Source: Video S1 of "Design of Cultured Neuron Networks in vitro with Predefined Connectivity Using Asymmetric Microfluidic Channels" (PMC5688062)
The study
The authors plate dissociated hippocampal neurons from embryonic (E18) mice in two chambers of a PDMS microfluidic chip, called Source and Target, joined by microchannels made of repeated asymmetric segments. They compare segment shapes and sizes and ask how each affects neurite growth between the chambers.

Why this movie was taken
It is the time-lapse example for the "Zig-zag" design with medium segments (100 µm long; whole channel about 600 µm; bottlenecks about 5 µm wide). Source chamber is at left, Target at right; the bright outlines are the channel walls. Each segment narrows to a bottleneck pointing right and has lateral "horn" structures intended as traps for neurites coming from the Target side. Phase contrast, ×20 objective, unlabelled living cells, no fluorescent marker. Images were acquired every 20 min over several days; no clock or scale bar is visible, and the exact start time is not stated.

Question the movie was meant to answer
How do neurites entering from each chamber grow within this channel over time, how far do they get, and how do they behave at bottlenecks and horns?

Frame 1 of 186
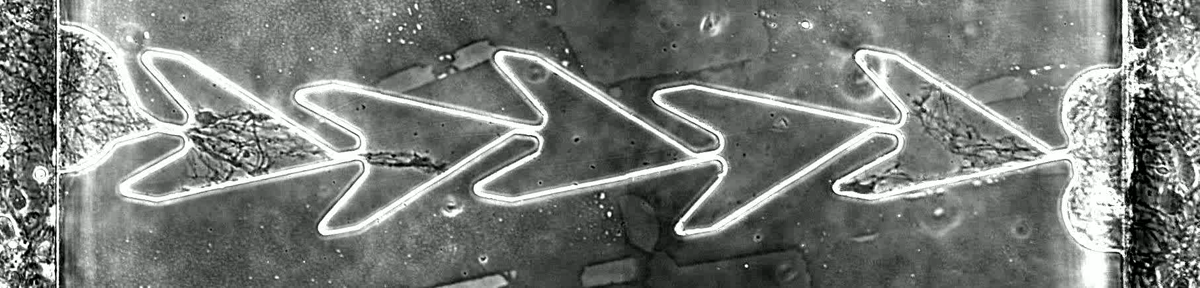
Hippocampal neurons in both chambers are sending neurites into the channel from opposite ends, and the two populations have not yet met. Each neurite advances by a growth cone, whose actin-driven protrusions probe and grip the substrate while microtubules extend behind to consolidate the shaft. In other cultures, growth cones tend to follow edges and earlier neurites, and their stiff shafts resist sharp turns. The zig-zag exploits this: walls should funnel Source growth cones into each bottleneck, while Target growth cones should be led into the horns and stall or turn back.

The culture is already established when filming begins. Source somata sit in a dense neurite mat, with one rounded, phase-bright cell that is probably dying or poorly attached. Source neurites pack the entrance, form a branched mesh in the first segment and have passed its exit bottleneck as a thin bundle reaching about halfway along the second. Target neurites have entered too, fanning through the segment nearest their chamber, with some material in its lower horn. The two middle segments look empty, so no continuous connection is visible. The longest processes are probably axons, but unlabelled phase contrast cannot distinguish them from dendrites. The movie now tests whether Source growth continues while Target growth is held.

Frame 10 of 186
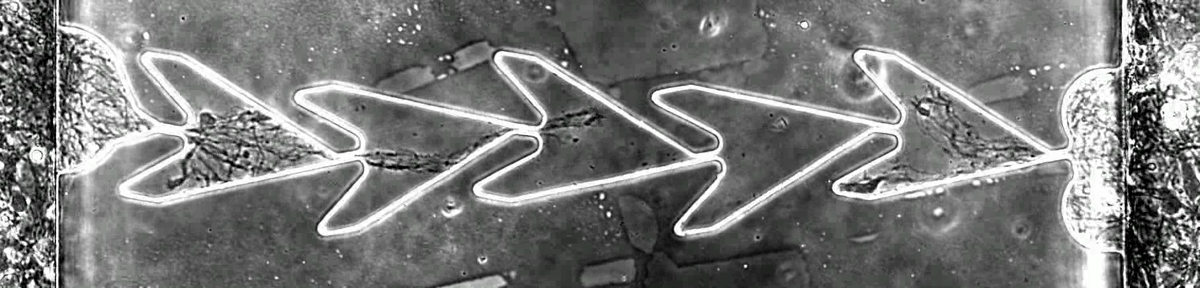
Source neurites have won the first directional contest: their bundle has extended from mid-second segment, through its exit bottleneck and roughly halfway along the third, a net advance of about 85 µm. Growth looks uneven. The leading tips crept at first, stood about 65 µm further on beyond the bottleneck at frame 4, then gained only about 17 µm by frame 10. A recording gap between frames 3 and 4 is likely: the neurite meshes in the channel and the Target chamber all change there as much as they do over about 2-3 h elsewhere, while the walls and fixed specks do not. The advance therefore probably took longer than the nominal 3 h, although growth hidden along the bright wall may contribute. The bundle runs onto the converging wall and follows it to the exit, as expected if growth cones track edges and later neurites fasciculate on pioneers.

Funnelling is imperfect, since a Source branch in the first segment now turns back toward its lower horn. Target neurites rearrange within their entry segment and lower horn without visibly crossing its far bottleneck. This fits trapping, but the interval is too short to separate it from slow growth.

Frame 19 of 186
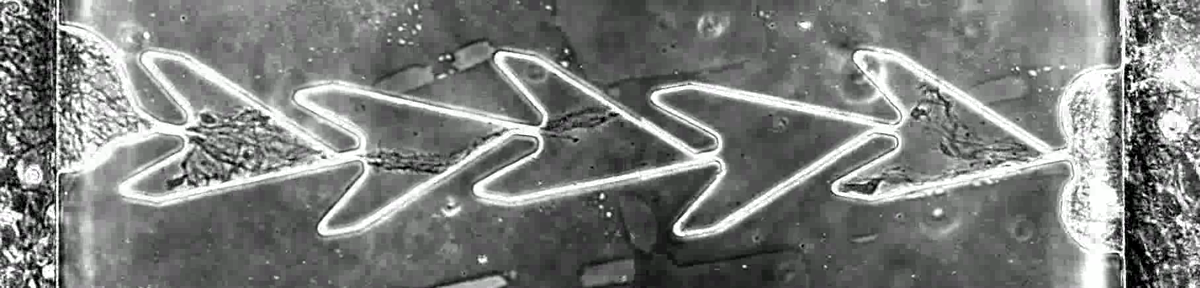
Source growth has slowed where the channel opens out. Over about 3 h the leading neurites in the third segment gained only about 8-10 µm, and they meet the oblique upper wall between frames 14 and 19. There the growth cones should lose the option of going straight and slide along the wall toward the next bottleneck, as the pioneers apparently did in the second segment. No neurite is yet visible beyond that point, although one pressed against the bright wall could be hidden.

Target neurites are reorganising more than they advance. Their loose fan has gathered into a darker strand running from the Target-side bottleneck up toward the base of the upper horn, probably by fasciculation and added neurites, while another group stays in the lower horn. None visibly crosses the far bottleneck, and the fourth segment remains empty. Continued growth without passage strengthens the trapping interpretation, but does not yet prove it. The Source branch near the first lower horn shows no clear advance.

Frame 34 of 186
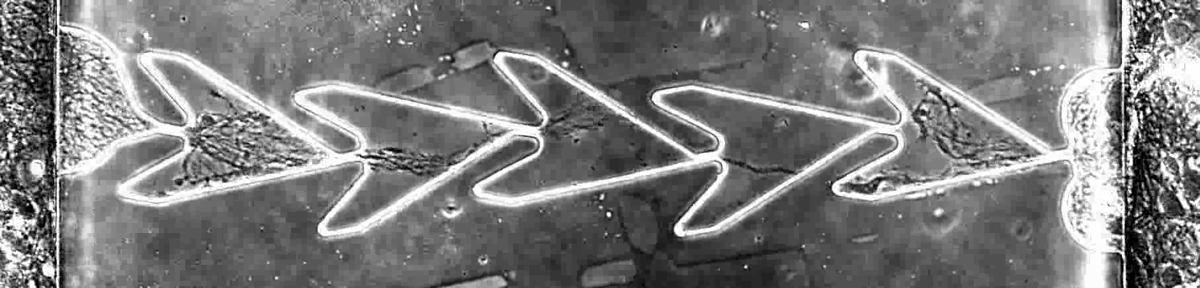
A Source pioneer has passed the third bottleneck and crossed the open part of the fourth segment, so a single thin neurite now leads the bundle by most of a segment. Its growth cone was first seen in frame 24, about 13 µm past the exit, and stood at about 27 µm in frame 25 and nearly 40 µm in frame 26. That is about 14 µm per interval, or roughly 40 µm/h. It met the converging lower wall at about frames 27-28, and its shaft then darkened without a visible gain. The tip has either paused on contact or is continuing unseen along the bright edge. The stretch along the third segment's wall was never clearly resolved either, so the slowing noted at frame 19 was probably only apparent for this pioneer. Other Source neurites spread through the third segment, and in the first segment a branch with a dark growth cone has entered the upper horn by about frame 31.

Target neurites keep branching and thickening near the base of the upper horn and persist in the lower one. They are close to the far bottleneck, but none visibly crosses it after about 11 h. The two populations remain separate.

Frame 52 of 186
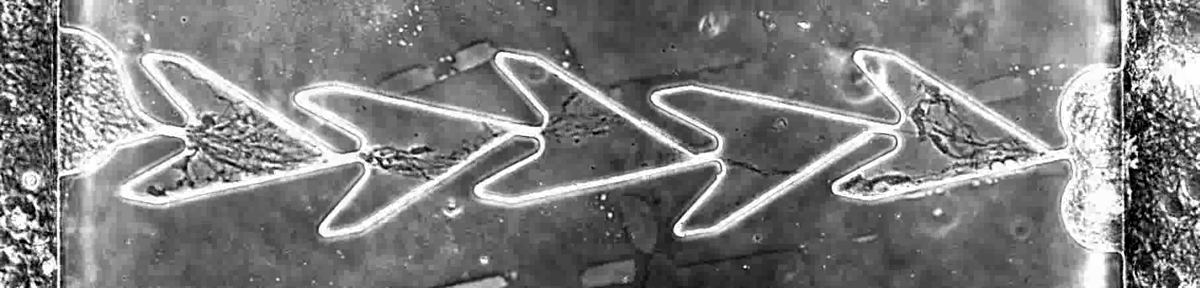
Source neurites have probably reached the Target arbor. At frame 39, about 12-13 h in, a thin process with a dark tip emerges from the fourth bottleneck into the Target-side segment. By frame 40 it spans the short gap to the Target neurites, and a faint straight strand remains there through frame 52. Its tip was free of the Target arbor when first seen, which favours a Source growth cone coming out over a Target one going in. The pioneer that met the fourth segment's lower wall near frame 28 would have needed to cover about 63 µm of wall in under 4 h, about 17 µm/h. Its apparent halt there was then growth hidden in the bright edge, as expected since axons tend to follow edges [PMC11497309]. Contact is visible, but a synapse cannot be judged.

Behind it, Source branches invade horns. In the first segment a dark growth-cone-like process lies in the lower horn from about frame 35, and the upper-horn branch persists. In the third, a branch runs toward the upper horn by frame 43. The second-segment bundle coarsens near its entrance, probably by fasciculation.

Target neurites thicken in the lower horn, and rounded phase-bright profiles appear on the lower wall near their own bottleneck from about frame 46. The rounded Source-chamber cell shifts without spreading, consistent with poor attachment.

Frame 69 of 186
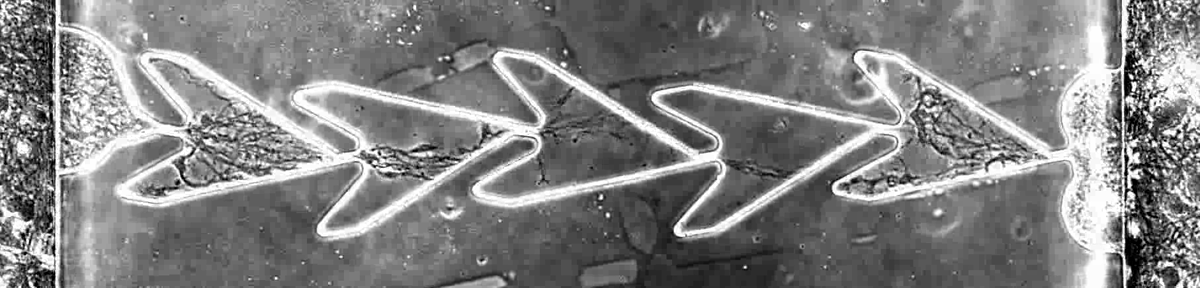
The strand joining the fourth bottleneck to the Target arbor persists, and the meeting zone starts to branch. From frame 60 a new process leaves the junction next to the Target neurites, bends back toward the wall and runs along it, and its tip reaches the lower-horn material by about frame 69. It could be a Source axon branching on arrival or a Target neurite; without a label its parent cannot be named. Either way the lower horn collects growth that begins close to the bottleneck.

In the third segment a Source branch appears on the lip below the entry bottleneck at frame 66 and grows into the lower horn, reaching about 20 µm by frame 69. The upper-horn branch persists. As in the first segment, horns capture Source neurites too. The pioneer's shaft in the fourth segment looks darker, perhaps because followers have joined it.

Target neurites form a denser mesh and send thin processes into their upper horn from about frames 60-66. Small rounded phase-bright profiles appear among the lower-horn neurites from frame 62. They may be swellings or vacuoles of stressed processes, or tight neurite loops. The rounded Source-chamber cell is still present.

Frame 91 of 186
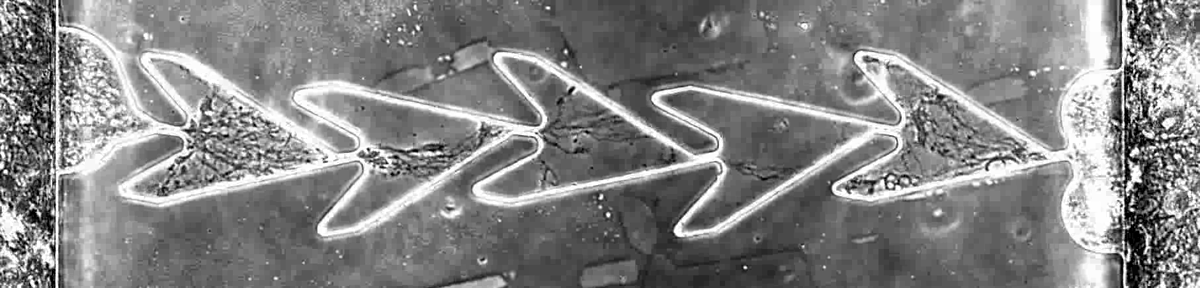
Growth continues at both ends of the Source arbor. At the fourth bottleneck's outlet a growth cone appears at frame 71 and runs down the opening of the Target-side segment, about 9 µm per interval or 27 µm/h. It reaches the lower wall by frame 74, leaving a straight shaft. A strand also ties this mouth to the Target arbor, so the process could be a Source axon leaving the bottleneck or a Target neurite deflected past it. From about frame 86 a faint upright process also stands in the fourth segment just before its exit, where no neurite was visible before. Dark sprouts appeared in the same position before the third exit from about frame 76, where only Source axons are expected, so collaterals from wall-hugging Source axons are the likelier explanation.

In the third segment, a new Source branch leaves the entry at about frame 85. It spreads a broad growth cone about 25 µm in, then stops. The upper- and lower-horn branches persist.

Rounded phase-bright profiles in the Target lower horn increase in number and reach about 4-5 µm across. Gradual enlargement suits swellings or vacuoles better than loops. The rounded Source-chamber cell remains to frame 78 and is gone at frame 79, consistent with detachment or death.

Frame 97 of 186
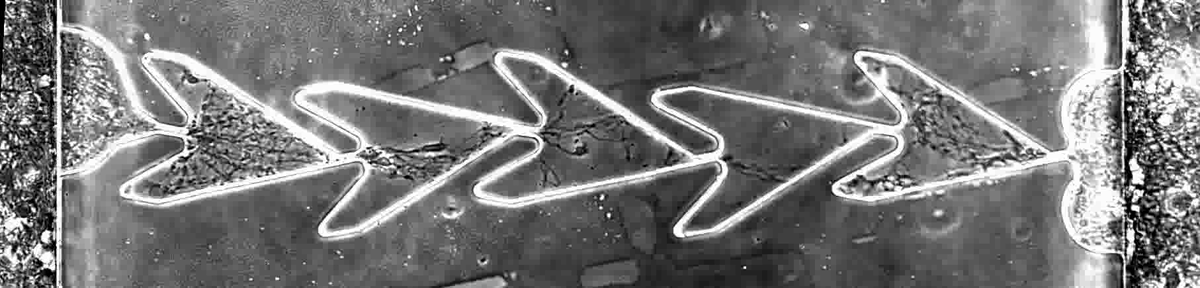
Source neurites are still adding branches behind the meeting zone. In the third segment, the broad growth cone that stopped beyond the entry becomes more compact. By frame 97 a new dark process hangs from the upper bundle toward the lower wall, absent one frame earlier, and the sprouts before the exit are larger. The faint process before the fourth segment's exit also persists.

Frame 97 needs care. Focus and contrast shift there, which sharpens many neurites at once, but focus cannot easily create the hanging process. A longer pause than 20 min before this frame is possible, so growth rates across it should not be trusted. The pioneer's darker shaft in the fourth segment is probably only better contrast.

Target neurites now show thicker dark processes in the upper horn and near their own bottleneck. The rounded profiles in the lower horn blur at frame 97 but stay visible in place, so they are persistent structures among the neurites and not loose bubbles washed away. Swellings, vacuoles and fixed loops all remain possible.

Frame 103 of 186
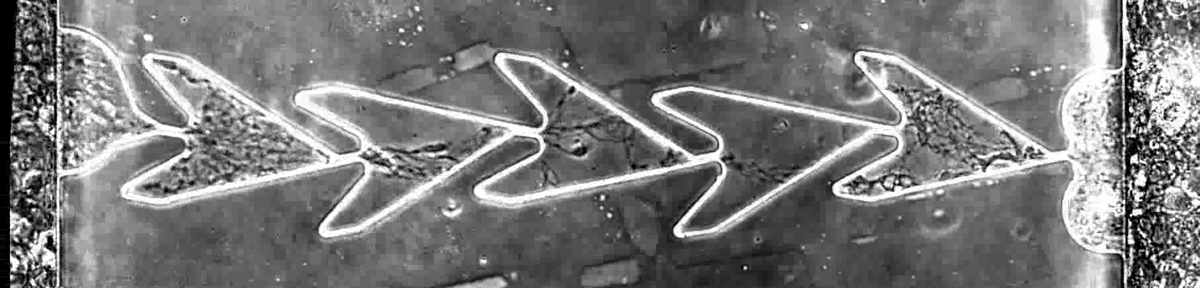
Source neurites keep exploring the third segment. The process hanging from the upper bundle reaches the lower wall by about frames 99-100, and by frame 103 it bends there toward the exit. This is what edge following predicts: a neurite that wanders off the bundle is caught by the opposite wall and turned back into the funnel. The growth cone that stopped beyond the entry has rounded into a dark bulb on the end of its shaft. That shape suits a stalled or swollen terminal, though its identity is a guess.

Two short upright processes now stand before the fourth segment's exit, again close to the lower wall, and the pioneer's shaft is unchanged. Nothing shows which population they come from, although Source collaterals remain the simpler reading.

Target neurites extend a thick process into the upper horn. Rounded profiles in the lower horn rearrange, with one now larger, so they are persistent but not static.

In the Source chamber, dark rounded patches in the mat are probably fixed somata: the clearest one holds its place while the texture around it changes.

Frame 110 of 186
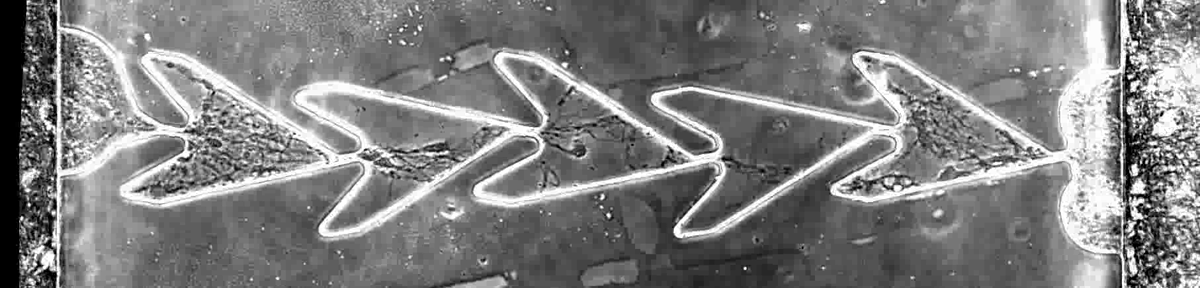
The Source arbor is still remodelling over these 2 h or so, although its main shafts hold their layout. In the third segment the neurite that met the lower wall now runs along it toward the exit by about frames 106-110, so a wandering branch has rejoined the forward path. The rounded bulb on the branch near the entry persists in place. Before the fourth segment's exit the upright processes become distinct at frame 109, each roughly 10 µm tall. The pioneer's shaft is crisper from about frame 108 without a clear gain in length.

Target neurites hold a thick process in the upper horn. The rounded profiles in the lower horn remain visible through frame 110, with the largest next to the wall. A new dome-shaped profile has formed on the lower wall between them and the Target-side bottleneck since about frame 103. New and enlarging rounded bodies suggest swelling or vacuolation of some Target processes, but loops are not excluded.

In the Source chamber, an elongated phase-bright body appears beside the channel edge from about frame 104. The patch lower in the mat stays put while turning from dark to bright, consistent with a fixed soma seen at changing focus.

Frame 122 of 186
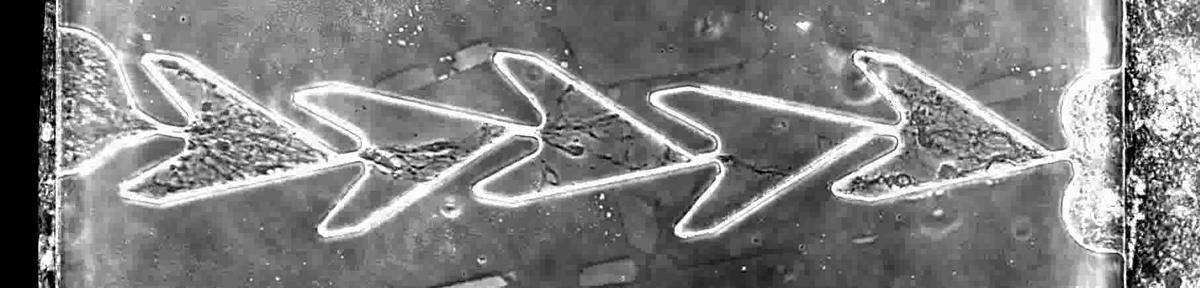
The Source arbor holds its main routes over these 4 h while fine branches shift. In the third segment the strand near the lower wall straightens and by frames 118-122 leads toward the exit, and the bulb near the entry stays in place. The pioneer's shaft in the fourth segment persists without a visible gain where it enters the wall's bright edge. The upright process before the fourth exit also persists through frame 122, now with a side branch. Its lasting presence argues against a focus flicker and for an established neurite in front of that bottleneck.

Target neurites fill their segment, including the upper horn, and lie against the fourth bottleneck's outlet, so the two populations cannot be drawn as separate there. The rounded profiles in the lower horn and the dome on the lower wall persist.

In the Source chamber, the phase-bright body beside the channel edge rounds up by frame 112 and stays nearly still. It had been elongated before, so it changes shape. A motile cell that has paused, perhaps glial, fits better than debris, although a soma rounding up is not excluded.

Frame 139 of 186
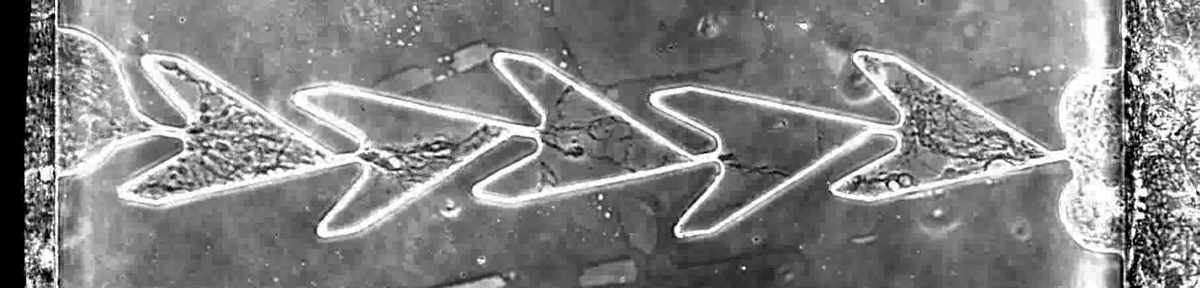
The neurites around the fourth bottleneck are being maintained. The upright process just before its exit is clearest at about frames 128-131, about 12 µm long, with a dark patch along the lower wall toward the pioneer, and it is still visible at frame 139. It probably arises from axons running hidden along that wall, since it stands on the wall itself, but a Target neurite that came back through the bottleneck would look the same. The pioneer's shaft fades and sharpens without a lasting gain.

In the third segment, a strand now runs from the bulbous ending near the entry to the exit, clear by frame 130. Source growth beyond the stalled bulb, or a neighbouring neurite passing it, could explain this.

Target neurites hold their mesh, with rounded profiles still in the lower horn, while the dome on the lower wall flattens by frames 134-139.

In the Source chamber, the phase-bright body moves about 14 µm between frames 128 and 131 and about 20 µm in all by frame 137, changing shape as it goes. Movement with shape change favours a crawling cell, perhaps glial, over debris.

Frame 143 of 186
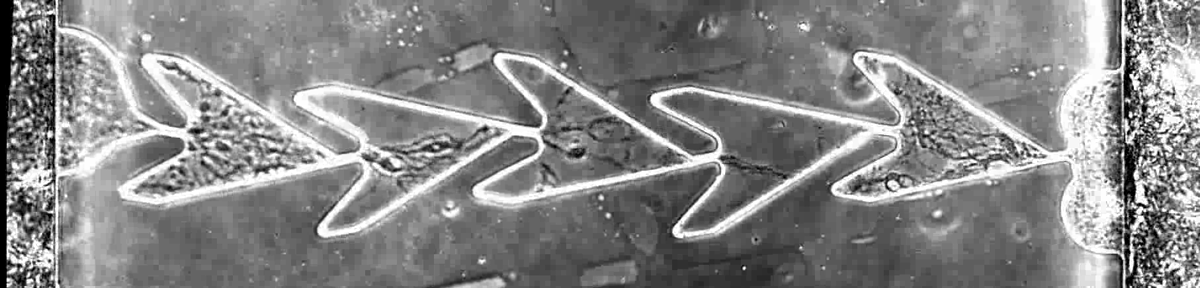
The arbor shows no clear change over this 80 min. The pioneer's shaft in the fourth segment still runs into the converging lower wall, and the thin upright process before that segment's exit remains in the same place. Stability of both suggests adhered shafts, with any dynamics confined to fine tips or hidden in the wall's bright edge. Target neurites keep their mesh against the bottleneck's outlet. One rounded profile in their lower horn now dominates at about 7 µm across, so these bodies have been enlarging or merging, which favours swellings or vacuoles over neurite loops.

A small oval profile with a bright centre becomes clearer in the Source bundle near the second segment's exit, and the bulb persists just past the third segment's entry. The oval could be a swelling or a gap where strands separate; a focus change would also sharpen it.

Beside the channel mouth, the phase-bright cell has spread into an elongated patch with fine processes, partly overlapping a fixed soma. Flattening after a period of rounding is what a motile, adherent cell does, but the crowded mat prevents identification.

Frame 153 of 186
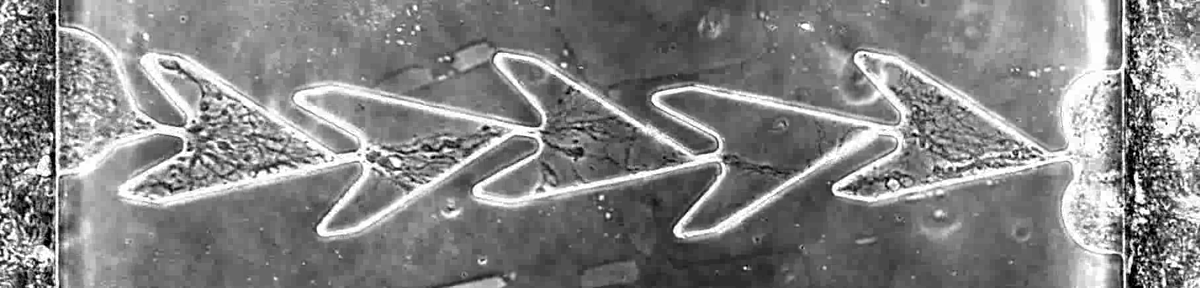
The neurites before the fourth bottleneck are elaborating. By frames 151-153 the upright process extends nearly from wall to wall, about 18 µm, and a second thin process runs from the lower wall into the bottleneck mouth itself. A visible neurite now leads into that gap, which supports continuity between the fourth segment and the Target-side one, although its direction of growth cannot be read. The pioneer's shaft still enters the wall's bright edge where it did before.

In the third segment, thin processes fanning from the entry toward the upper wall look more numerous from about frame 148. Some may be new collaterals, but the first-segment mesh sharpens over the same frames, so better focus explains part of this. The bulb near the entry stays put.

Target neurites lose the large rounded profile on the lower wall near their own bottleneck between frames 151 and 153, and a strand of neurites lies in its place. It may have collapsed or slipped out of focus. The rounded profiles in the lower horn remain.

The motile cell in the Source chamber stays near the channel mouth's corner and draws up into a compact body by frame 153.

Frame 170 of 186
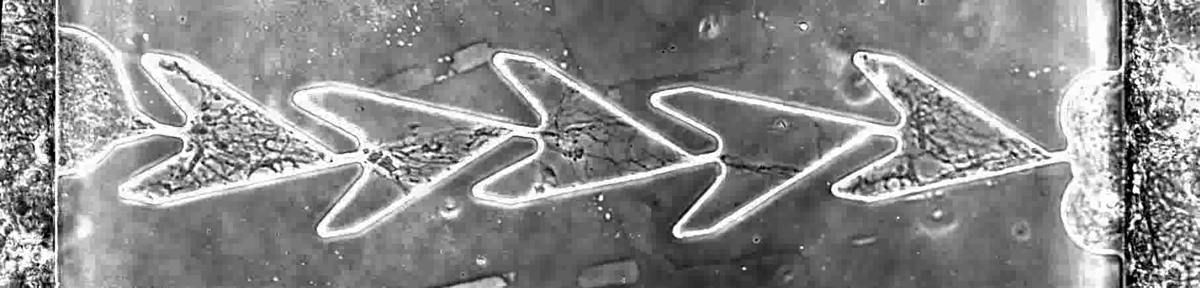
Source neurites renew growth locally while the main routes hold. In the third segment the bulb that had stood near the entry since the second day loosens from about frame 158. Fine processes run from it toward the lower wall, and a dark tip crosses the gap at frame 164 and nears the wall by frame 166. By frame 170 the bulb looks granular and broken up. A terminal resuming growth by sprouting would explain the processes; degeneration of the swelling with separate neurites passing it is the alternative. The fourth-segment shaft is darker, perhaps through fasciculation, although focus contributes, and the processes before the fourth exit persist.

Target neurites show a thicker dark link between the mesh below the bottleneck's outlet and the lower horn by about frame 160. Rounded profiles remain in that horn. Long strands beside the channel mouth in the Target chamber appear at frame 159, blur, and return at frame 170, as expected of established bundles passing through focus.

The phase-bright cell in the Source chamber elongates along the channel edge and moves away from the mouth's corner by frames 167-170, confirming a motile cell.

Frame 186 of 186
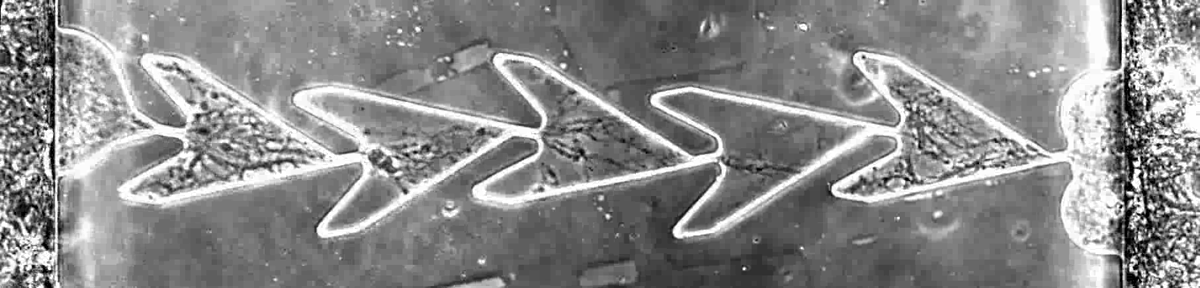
The Source arbor ends the movie maintained on its main routes, with the two populations in probable contact at the fourth bottleneck. The fourth-segment shaft still runs into the wall's bright edge, the processes before that segment's exit remain visible but faint, and Target neurites lie against the outlet. A dark knot of Source neurites just past the second segment's entry looks coarser by frame 186, probably fasciculated strands or a swelling, although focus also changes. In the third segment the bulb has shrunk to a small knot on thicker strands, with fine processes beyond it.

Target neurites keep their mesh and the enlarged rounded profile in the lower horn. The motile cell in the Source chamber moves about 20 µm further along the channel edge by frame 173, rounds up, and returns part of the way by frame 186.

Overall, Source neurites passed four bottlenecks by about 13 h, the fourth along a hidden wall path, then branched in the channel and its horns. Target neurites filled one segment and both its horns, with no unambiguous passage backward. This fits directional bias, but one channel cannot separate trapping from weaker Target growth, and the parentage of processes near the meeting point is unresolved.

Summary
Neurites from two neuron populations extended by growth cones into an asymmetric channel, where walls probably steered them and earlier neurites gave later ones a track. When filming began, Source neurites had already passed the first segment's exit, and Target neurites occupied the segment nearest their chamber. A Source bundle was visible beyond the second segment's exit at frame 4, probably after a recording gap. By about 8 h a single pioneer had entered the fourth segment, and it crossed the open part at about 40 µm/h to reach the converging wall by about 9 h. At 12-13 h a process emerged from the fourth bottleneck and spanned the gap to the Target neurites. It was most likely the same pioneer after growing unseen along the wall.

Source branches meanwhile entered horns in the first segment (10-12 h) and the third (from about 14 h). New processes grew around the fourth bottleneck from about 20 h, and others stood before its exit from about 28 h to the end. Target neurites filled their segment and both its horns. Main shafts then held their routes while fine branches kept remodelling to about 62 h.

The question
The movie answers it largely for Source neurites. They crossed three further segment exits during filming (frames 1-4, 24, and most likely 39-40) and so reached the Target arbor in the last segment. They followed converging walls into bottlenecks, often hidden in the bright edge, but some branches entered horns. Target neurites stayed visibly within one segment. Their growth filled the lower horn from frame 1 and the upper horn from about frames 60-103.

This fits directional bias. However, one channel cannot separate trapping from weaker Target growth. The processes in front of the fourth exit (frames 86-186) are probably Source collaterals, but a Target neurite that passed backward is not excluded.

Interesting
First, a growth cone seemed to stop at a wall but probably grew on unseen for about 63 µm in under 4 h and met the other population. I am confident that a process appeared at the outlet, fairly sure that it came from Source, and unable to say whether synapses formed. Sparse membrane labels of different colours in the two chambers would settle its origin, and synaptic markers or calcium imaging would test connection.

Second, Source branches filled horns meant for Target neurites, and one branch in the third segment formed a bulb that stood for about a day before fine processes appeared beyond it. The branches are clear; whether the bulb is a paused growth cone that resprouted or a degenerating swelling is not. Labelling actin and microtubules, with Tau and MAP2 staining, would show its state and distinguish axons from dendrites.

Third, rounded phase-bright profiles arose among the Target neurites from about 15-20 h, and those in the lower horn enlarged from about 4-5 to 7 µm. Growth of this kind suits swellings or vacuoles better than neurite loops, so they are weak evidence for growth cones turning back. I am moderately sure of the enlargement and unsure of the cause. Confocal stacks with a membrane label and a degeneration marker would decide.

